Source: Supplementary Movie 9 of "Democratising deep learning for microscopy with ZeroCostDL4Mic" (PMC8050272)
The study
The authors present a set of cloud-based notebooks for training and applying deep learning networks to microscopy images, and try them on example datasets. One network, Noise2Void (N2V), is a self-supervised denoising method that needs no paired clean images.

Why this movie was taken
It is the 2D example for Noise2Void. Live human U-251 glioma cells, with paxillin tagged with GFP at its endogenous gene by CRISPR/Cas9, were plated on fibronectin-coated polyacrylamide gel (stiffness 9.6 kPa) and filmed with a spinning-disk confocal microscope (63x water objective). The only marker is paxillin-GFP, shown in a false-colour scale that appears to run from dark purple (low) to pale yellow (high). Left column: raw images; right column: N2V output from a model trained on a single time point and applied to the rest. Top row: full field; bottom row: the yellow-boxed region (ROI) magnified. The printed clock runs from 0 to 110 min in the frames supplied; the frame interval is not stated. Scale bar 20 µm (top row).

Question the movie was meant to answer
How do the raw and N2V-processed images of paxillin-GFP compare over time, and what can be seen of the cells in each?

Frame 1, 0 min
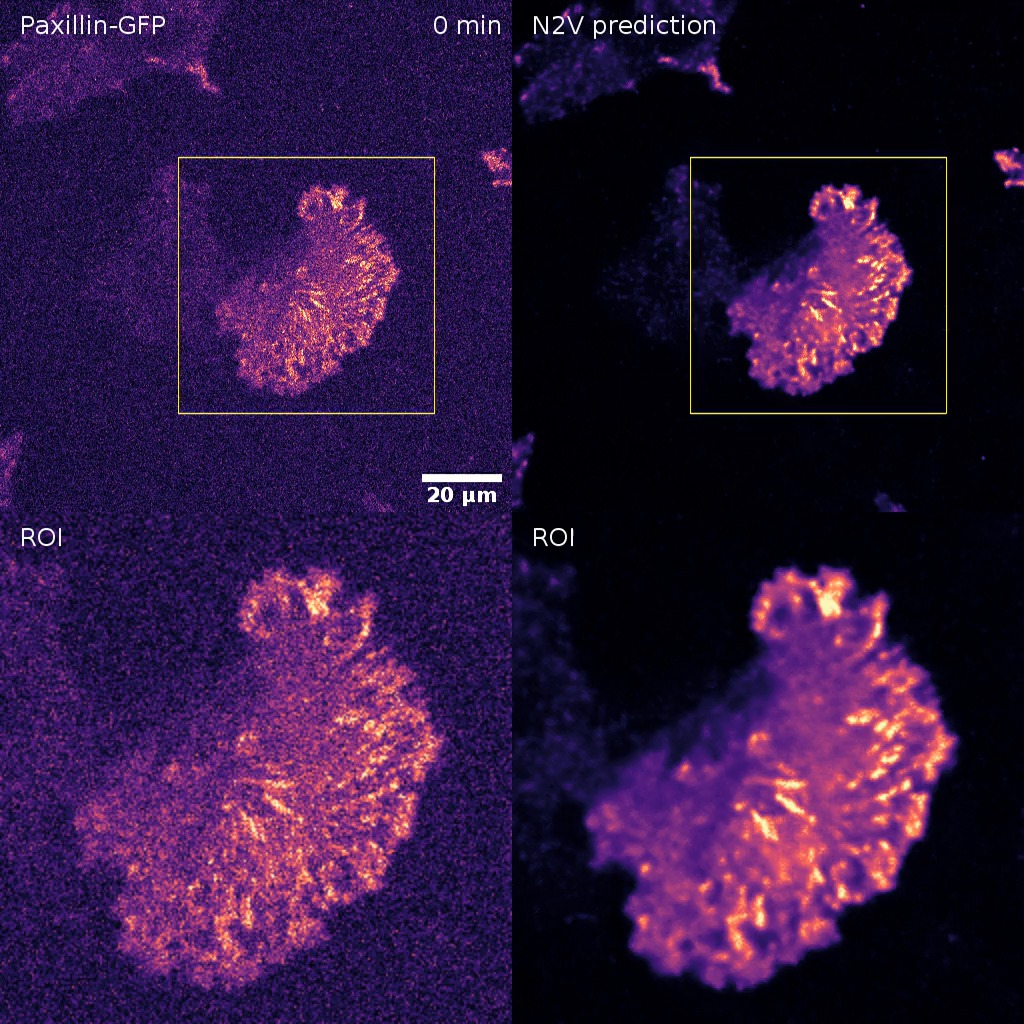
U-251 glioma cells grip fibronectin on this gel through integrins, and paxillin is one of the adaptors recruited to the integrins' cytoplasmic tails, helping connect them to actin and to FAK/Src signalling. In migrating cells generally, small adhesions form beneath an actin-driven protrusion; some disassemble, while others elongate along the actin as myosin pulls on it. Because the tag sits on the endogenous gene, paxillin is not overexpressed, but the signal is weak. The movie tests whether N2V can recover adhesions from such noisy images as they change.

The central cell, about 50 µm across, is well spread and looks polarised. Paxillin concentrates in many short, roughly radial streaks along its broad convex margin, as expected if actin pulls inward there, with longer plaques further in that are probably older. The opposite, concave side has few adhesions and may be the rear, though one frame cannot show direction. Loops of paxillin around dark centres in the protruding lobe and near the margin could be adhesions ringing small ruffles or podosome-like structures. The haze between adhesions is probably unbound cytoplasmic paxillin. A far dimmer sheet abuts the concave side; it could be a neighbour with lower expression or incomplete editing, or a poorly adherent part of the same cell.

The streaks are already discernible in the raw image; N2V makes their outlines clearer, but its finest texture needs checking against the raw data.

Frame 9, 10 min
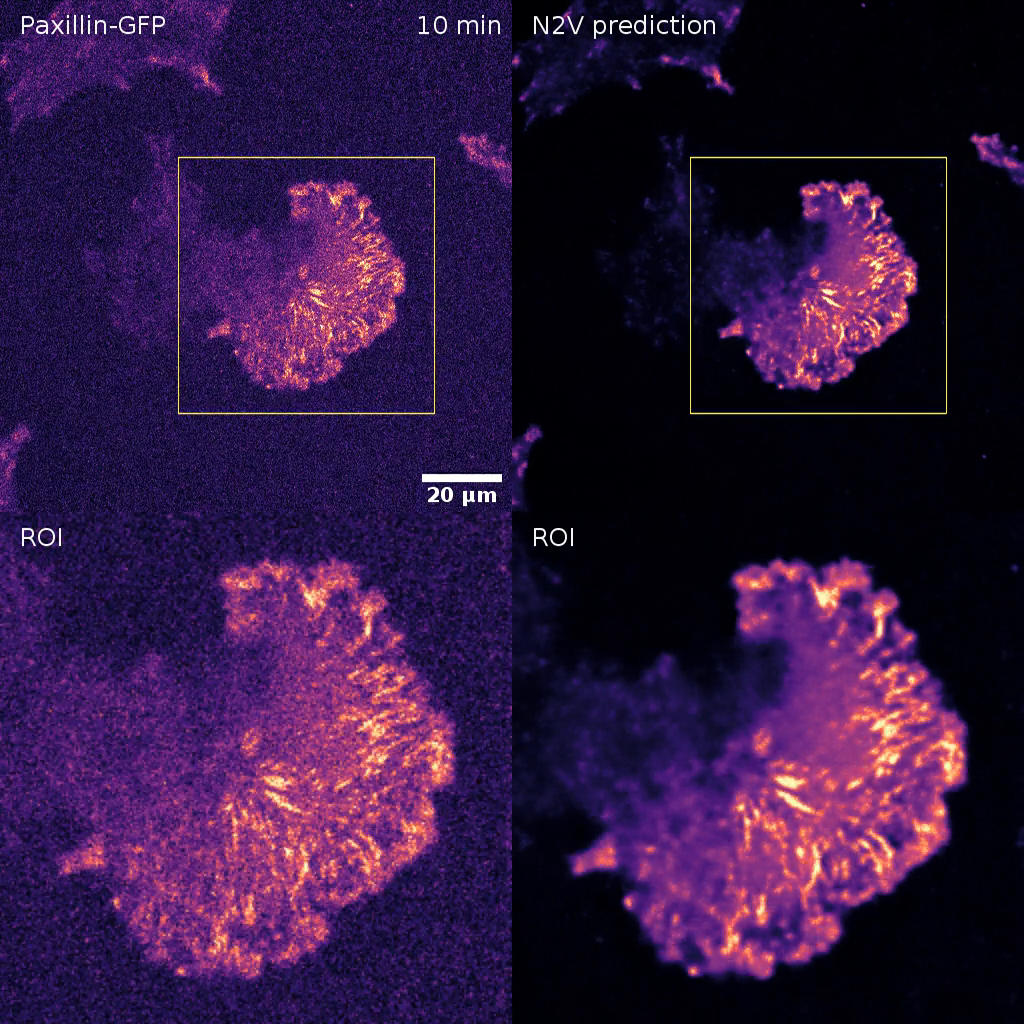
The central cell is turning its adhesions over, and the convex margin now behaves like a front. Its outer flank and upper lobe have crept outward by about 1–2 µm while the lower margin held or drew back slightly. Paxillin streaks again fill the advanced edge, so new adhesions probably formed there as actin pushed the membrane forward. The long inner plaques stayed almost in place, as expected of adhesions anchored to the gel.

Paxillin thinned on the concave side, and its far corner narrowed to a spike with a paxillin-rich tip, probably a rear adhesion under tension. This supports that side being the rear. The faint haze beyond it could be lifted cell body, an overlapping neighbour or a focus shift; the sharper streaks may also partly reflect focus.

The lobe's loop opened up within minutes, whereas a small ring near the inner plaques persisted, so the loops may not all be the same structure. The raw images show the main shape changes too, so N2V did not invent them.

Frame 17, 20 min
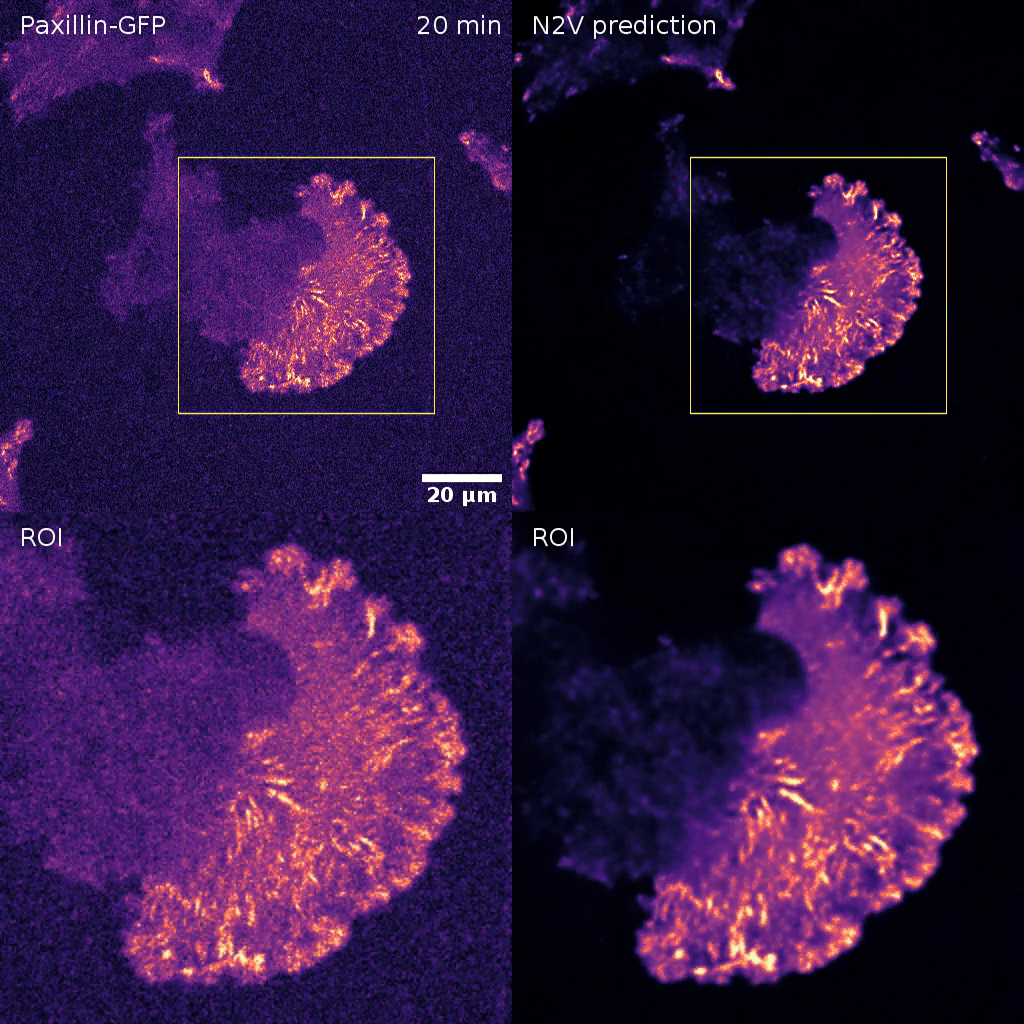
The central cell has given up much of its rear attachment and become a fan-shaped crescent. By 15 min its rear spike was gone, and paxillin along the concave side had dropped; the next five minutes mainly deepened the upper concavity. Rear adhesions probably released as myosin pulled on them, though a focus shift closer to the gel could exaggerate the loss. Meanwhile the convex front and upper lobe gained roughly 1.5–2 µm, again filled with paxillin streaks, and the lower corner spread sideways with bright new adhesions. The long inner plaques barely moved, so the rear boundary now lies beside them.

The haze behind the cell now has its own outline, continuous with the dim lobes further back. A low-paxillin neighbour, perhaps partly beneath the central cell, therefore looks likelier than lifted cell body. N2V, as displayed, shows this sheet less clearly than the raw image does.

The small ring noted as persistent has given way to short streaks.

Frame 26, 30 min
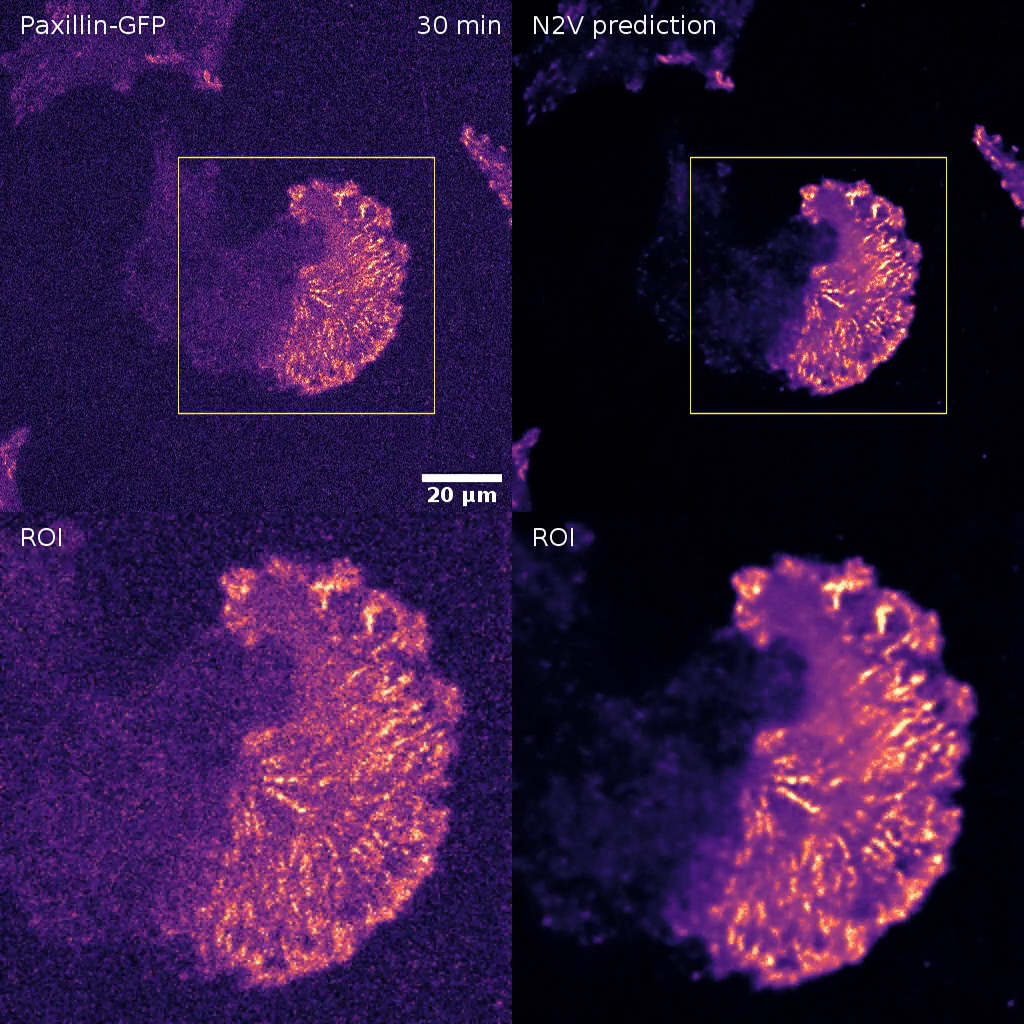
The central cell has let go of its lower corner while the middle of its front has stalled. By 25 min the bright adhesions at that corner had faded with its outline still in place; between 25 and 30 min the paxillin-rich edge withdrew by about 9 µm. That order suggests adhesions weakened first and contraction then pulled the corner in. Front streaks stayed bright, so the loss is not simply bleaching or defocus.

The front is now uneven. The outer flank drew back by almost 1 µm and the upper lobe's top slipped back slightly, though its tip curled rearward with fresh adhesions. Either side of the flank the edge kept advancing: by about 1–1.5 µm on the upper flank, and by about 2 µm along the lower front, where the concave stretch has filled out behind a paxillin-lined rim. Protrusion is therefore probably controlled locally. On the upper flank, streaks became thicker and more distinct behind the edge, consistent with adhesions maturing along actin bundles. The inner plaques held.

The haze now reaches into the vacated corner and grades into the crescent. It could be a neighbouring cell or this cell's own lifted body or rear, and one marker cannot separate them.

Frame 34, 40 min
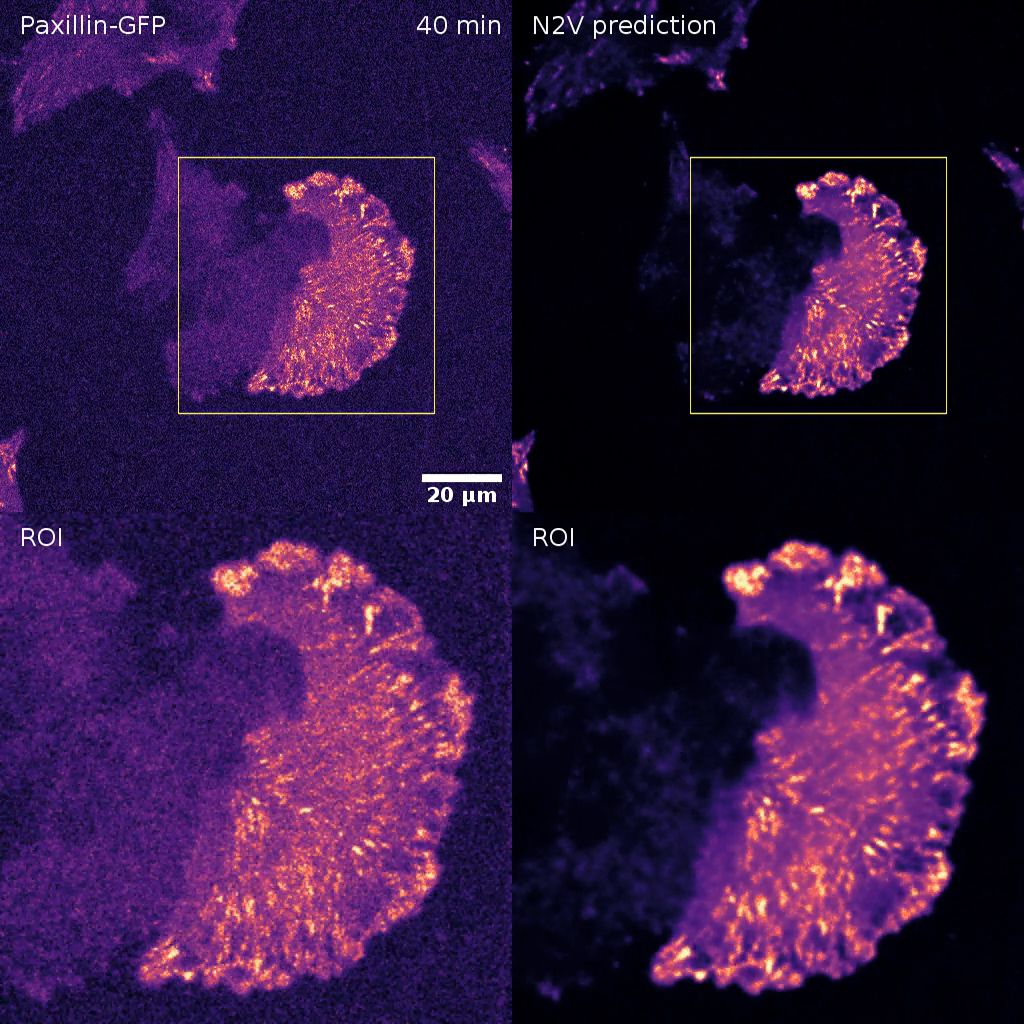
The central cell is now dismantling its oldest anchors. The long inner plaques, steady until 30 min, had shortened and faded by 35 min and are nearly gone at 40 min, while streaks beside them stay sharp, so local disassembly is likelier than defocus. Earlier plaques kept their place as they faded, as expected of adhesions losing paxillin rather than sliding. Thick streaks on the upper flank also thinned, and paxillin now marks the scalloped front more strongly.

The front has resumed its advance, by roughly 1–2 µm at the outer flank and upper lobe. The lower corner has re-extended sideways by about 7 µm, ending in a bright new adhesion cluster. The lobe lost its rearward-curled adhesions, leaving a smooth concave edge, probably contractile actin pulled taut between the lobe and the remaining rear adhesions.

The hazy sheet has extended a ragged edge of its own into the gap behind the lobe. This again favours a separate neighbour, though it remains unproven.

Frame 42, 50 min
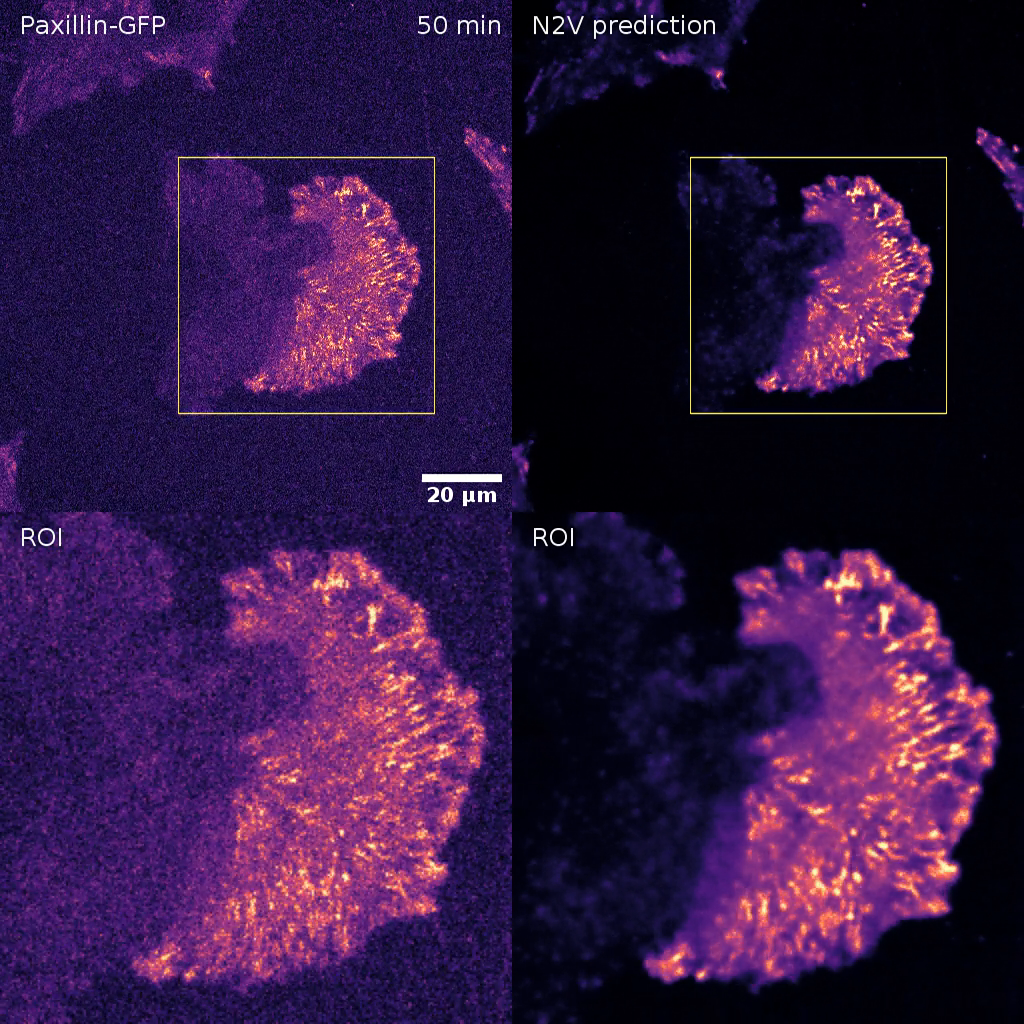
The central cell is reinforcing its grip along the outer flank while the rest of its front weakens. By 45 min the flank's paxillin had gathered into bright, parallel radial streaks, and by 50 min these form a deep band behind an edge that has crept out about 1.5 µm. This reverses the thinning seen at 40 min, so the flank seems to cycle between protruding with paxillin at its rim and maturing adhesions behind it, probably as myosin-driven actin flow elongates them. A blocky plaque in the upper lobe held its place throughout.

Elsewhere, the lobe tip's bright cluster broke up into smaller streaks, and the lower front and margin drew in by about 1.5 µm, leaving a concave edge beside a still-attached corner. Each frame appears to be contrast-stretched separately, so these local losses are best read relative to the brightening flank, and no overall dimming or bleaching can be judged.

The hazy sheet pulled in its far edge by roughly 10 µm by 45 min, then pushed out a rounded lobe with faint paxillin at its rim. Such protrusion suggests a separate neighbour, but a trailing part of the same cell remains possible.

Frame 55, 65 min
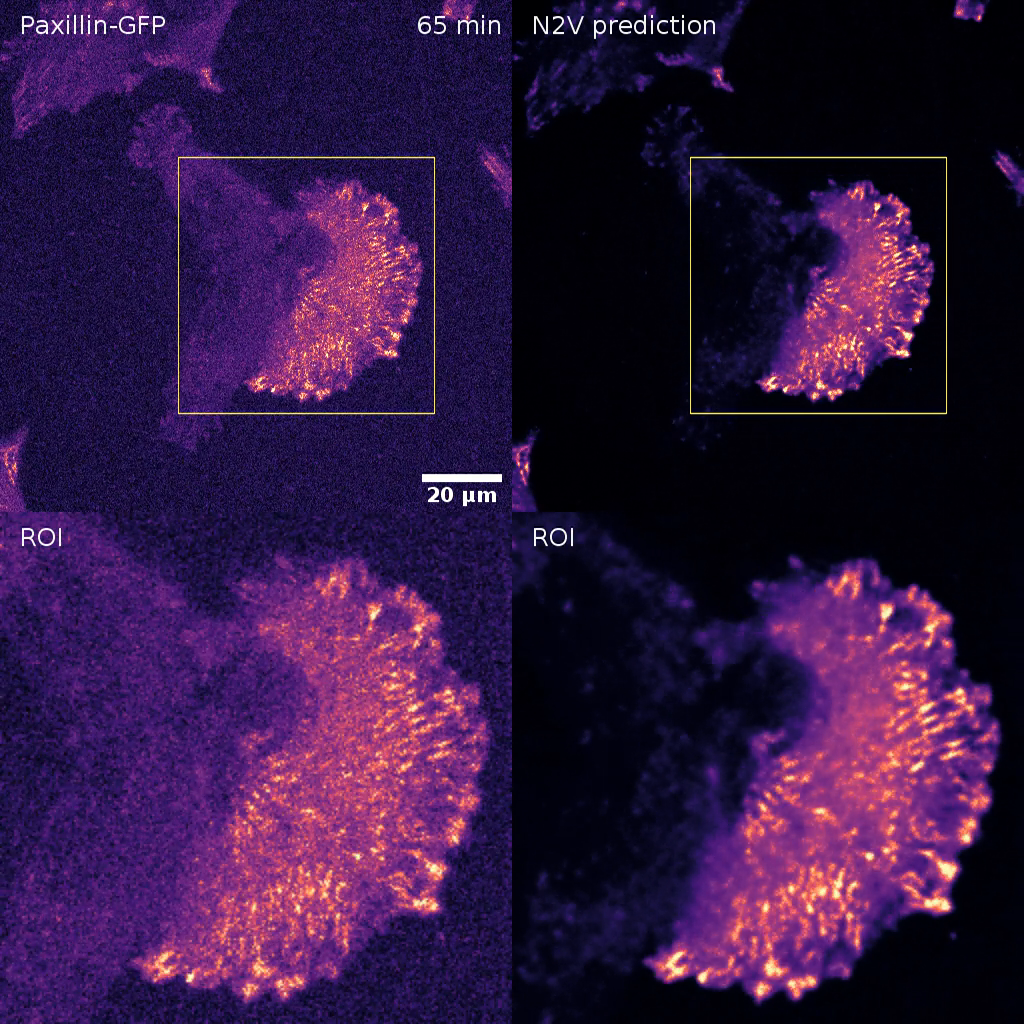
The central cell is giving up its upper lobe while it rebuilds adhesions along its lower front. The lobe's rearward tip lost most of its paxillin, mainly after 55 min, and its blocky plaques faded, except one beside a dark-centred loop. The lower margin instead bulged by 1–2 µm and gained bright clusters along its rim and side corner, reversing the weakening seen at 50 min. The outer flank kept its radial streaks but barely advanced, probably because protrusion and contraction nearly balance there.

The hazy sheet is spreading in two directions. Its upper arm has reached roughly 13 µm outward, ending in a fan with fine paxillin streaks, and a lower arm has also grown; between the upper arm and the crescent its edge has straightened, probably under tension. Resolved tip streaks suggest it grips the gel in focus, so lifted cell body is now unlikely. The abrupt step in diffuse paxillin favours a low-expressing neighbour, although the joined outlines keep one cell possible.

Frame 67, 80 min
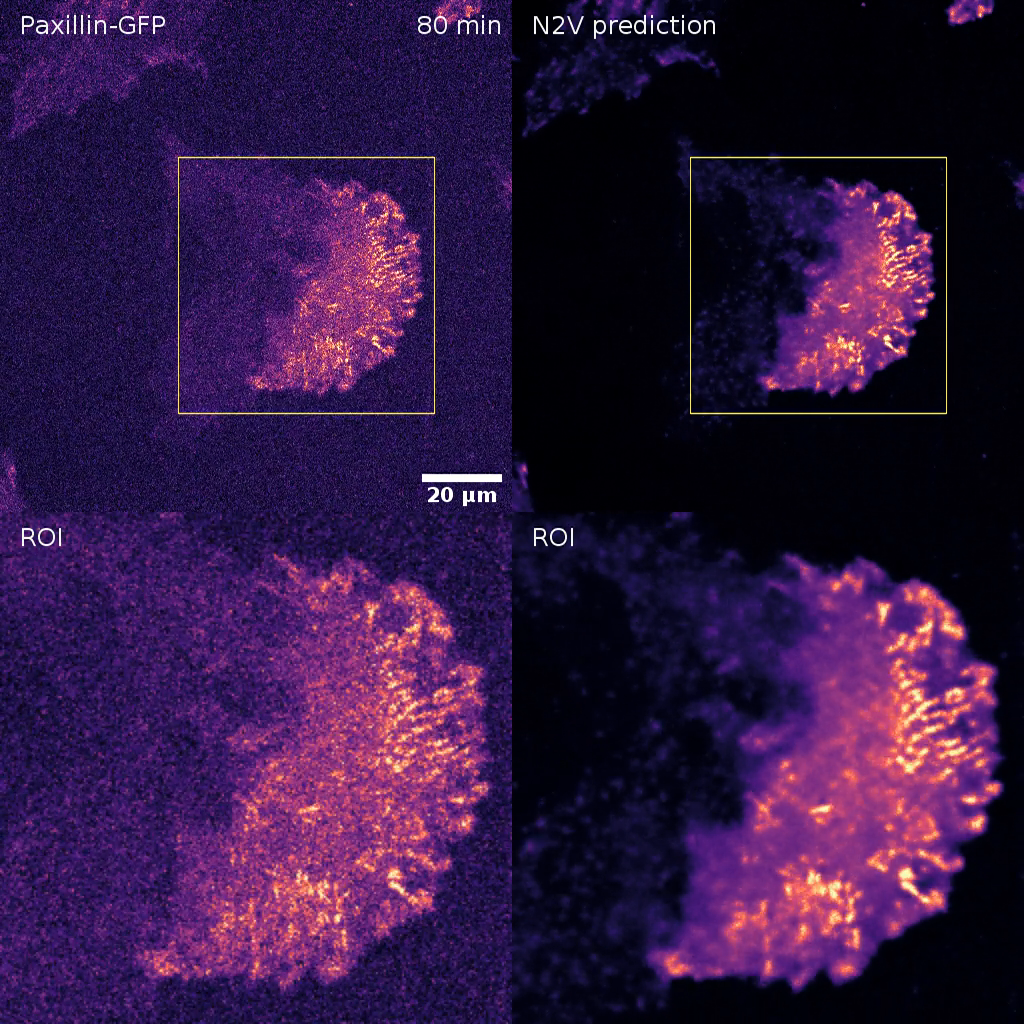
The central cell now holds its outer flank nearly still while strengthening its grip there. Radial paxillin streaks thicken behind the margin and their inner ends merge into a dense band, yet the edge gains only about 0.5 µm, as expected if contraction balances actin-driven protrusion. On the lower flank, rim clusters had drawn out by 70 min into two long streaks flanking a paxillin-poor centre, probably adhesions elongating along actin. In U2OS cells such growth follows myosin-driven actin flow and persists even when tension falls by 75% (PMC3726642). The isolated plaque beside the upper loop stays put, so some adhesions outlive their neighbours.

Elsewhere the front shifts piecemeal. Outside the upper loop the margin advances by about 2 µm, and the concave stretch below the lower flank fills outward by 1–2 µm, whereas the lower rim loses most of its new clusters and draws in by about 2 µm, its corner still attached. Streaks along the rear edge look thinner, but this frame is softer than its neighbours, so that loss is uncertain.

The sheet's upper arm has collapsed from a fan to a narrow tip, losing its fine streaks first, while its edge spreads into the gap beside the lobe. There the paxillin step has become graded, weakening my 65 min argument for a separate neighbour; overlap or a thinning lobe could also explain it.

